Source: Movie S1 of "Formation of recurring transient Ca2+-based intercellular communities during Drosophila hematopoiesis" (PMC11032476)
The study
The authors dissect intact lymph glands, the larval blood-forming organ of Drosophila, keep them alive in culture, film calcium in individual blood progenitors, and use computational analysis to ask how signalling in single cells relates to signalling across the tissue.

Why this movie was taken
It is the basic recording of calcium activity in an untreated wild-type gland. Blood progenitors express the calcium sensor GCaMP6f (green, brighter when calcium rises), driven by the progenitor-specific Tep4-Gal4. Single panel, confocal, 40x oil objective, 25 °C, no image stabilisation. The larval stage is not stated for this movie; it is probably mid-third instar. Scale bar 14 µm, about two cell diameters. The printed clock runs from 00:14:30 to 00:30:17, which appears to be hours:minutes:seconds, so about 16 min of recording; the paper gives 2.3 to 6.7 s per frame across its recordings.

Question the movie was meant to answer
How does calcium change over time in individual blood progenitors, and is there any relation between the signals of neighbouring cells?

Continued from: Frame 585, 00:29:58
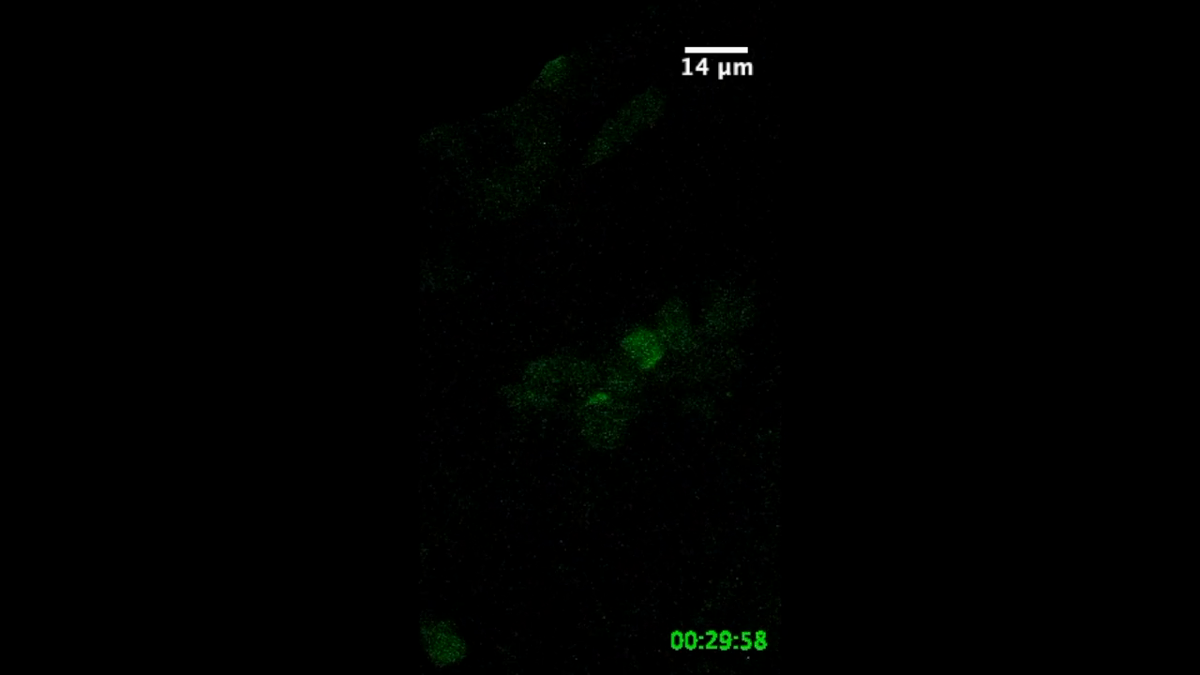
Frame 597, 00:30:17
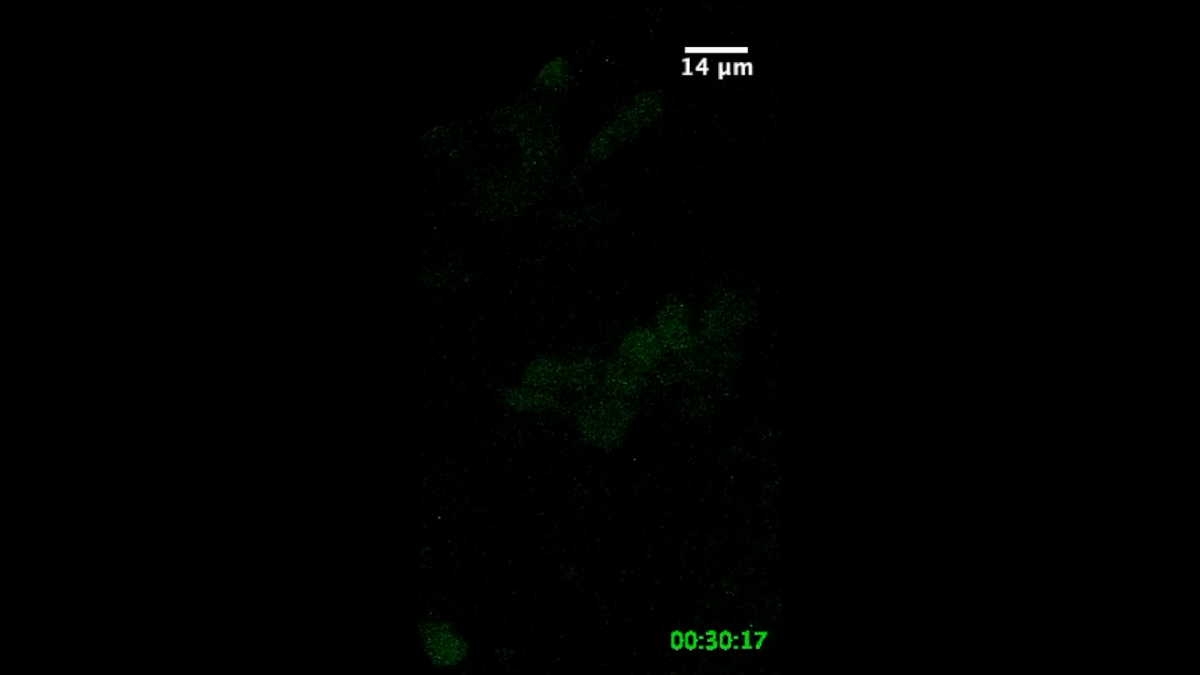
The progenitors finish clearing calcium, and the recording ends in one of the quiet spells that have separated bouts throughout. The rounded progenitor drops from its modest rebound to near rest by 30:04 and does not fire again, so its renewed release was brief.

The sliver at the lower group's upper border stays raised and widens slightly at 30:04, fades by 30:11 and is gone by 30:17. It lies within the outline of the narrow progenitor that fired at 20:03 and 27:05 but reaches only about half of those strengths, so it is probably that cell firing partially; it did not visibly pass activity on.

Over this 16 min recording, individual progenitors fire repeated transients of variable length. Touching cells often fire in sequence, as gap-junction relay would predict, and start within one frame of each other about twice as often as expected if each cell's firing times were shifted at random; yet they also fire alone. Coupling therefore looks local and conditional, though showing that gap junctions carry it would require blocking them.

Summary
Blood progenitors hold cytosolic calcium low, then release it in brief pulses. In most animal cells, IP3 receptors release calcium from the ER and pumps clear it; this movie shows the calcium but not its source. The progenitors start near rest (14:30), and individual cells fire by 14:36. Transients usually fill one cell and last about 30 s (most between 17 and 40 s). Bouts are separated by near-silence (for example 21:20, 24:51, 30:17), and most sites fire again after intervals from under a minute to over ten minutes, so silence is recovery rather than exhaustion. A faint ring-shaped body, probably a pericardial cell, never fires.

Touching cells often fire in sequence: at 16:00–16:12, 17:16–17:42, through the lower group at 21:32–22:04, in a three-cell band sequence at 27:18–27:50, and in a faster inward sequence at 29:13–29:26. Gap-junction passage of IP3 or calcium, renewed by each cell's own release, would explain this; in the wing disc, calcium waves need the IP3 receptor, SERCA and the innexin Inx2 (PMC4980486). Other cells fire with resting neighbours, as at 19:30. By 30:17 the glow again resembles that at 14:30, so the progenitors recovered their resting state.

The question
The movie answers the first part clearly: individual progenitors produce repeated, irregular transients of variable length and strength, against a stable resting level (compare 14:30, 18:52 and 30:17).

For the second part it supports a local relation. Of about 85 transients in some 30 cells or cell profiles, 22 began within one frame of a transient in a touching neighbour, and 32 within two frames. Shifting each cell's firing times at random gives about 10 and 16 (P about 0.005 and 0.002). Cells 15 to 40 µm apart show no such excess. Yet most transients have no visible partner, touching cells also fire alone (19:30–19:56, 22:36), and separated cells fire together (17:36, 25:55). This is one plane of one gland with outlines judged from the activity itself, so hidden links and local shared cues remain. Gap-junction block is needed to name the route; in the wing disc, losing Inx2 left single cells and small groups sparkling (PMC4980486).

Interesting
1. The elongated group is three cells. The spindle and its band-facing neighbour usually fire within 7 s of each other, and either can lead (spindle at 14:36 and 29:13, neighbour at 16:25 and 20:28), yet each also fires alone (22:36, 26:27). The outermost cell touches the spindle but fires only alone (19:30, 23:34, 26:52). Contact is therefore not enough; coupling may differ between contacts or depend on store refilling or IP3-receptor recovery. The firing pattern is clear; the cause is a guess. Releasing caged IP3 in the spindle, with and without innexin knockdown, would test it.

2. Touching cells show second rises within one bout: shared ones in the lower pair (15:53, 29:00), after which they clear unequally (29:07), and alternating ones between the rounded cell and an upper-pair cell (27:37–27:50). They may exchange a trigger while pumping independently. I am confident of the rebounds, less of the exchange. Faster volumetric imaging with IP3-receptor or SERCA knockdown in single-cell clones would help.

3. Some transients begin in part of a cell and fill it within about 7 s (16:57–17:04, 25:10–25:16), suggesting an internal release wave. Overlapping cells can mimic this, as the wedge and oval at 21:32–21:39 show, so confidence is moderate. Membrane labelling and faster imaging could show whether waves start at cell contacts.

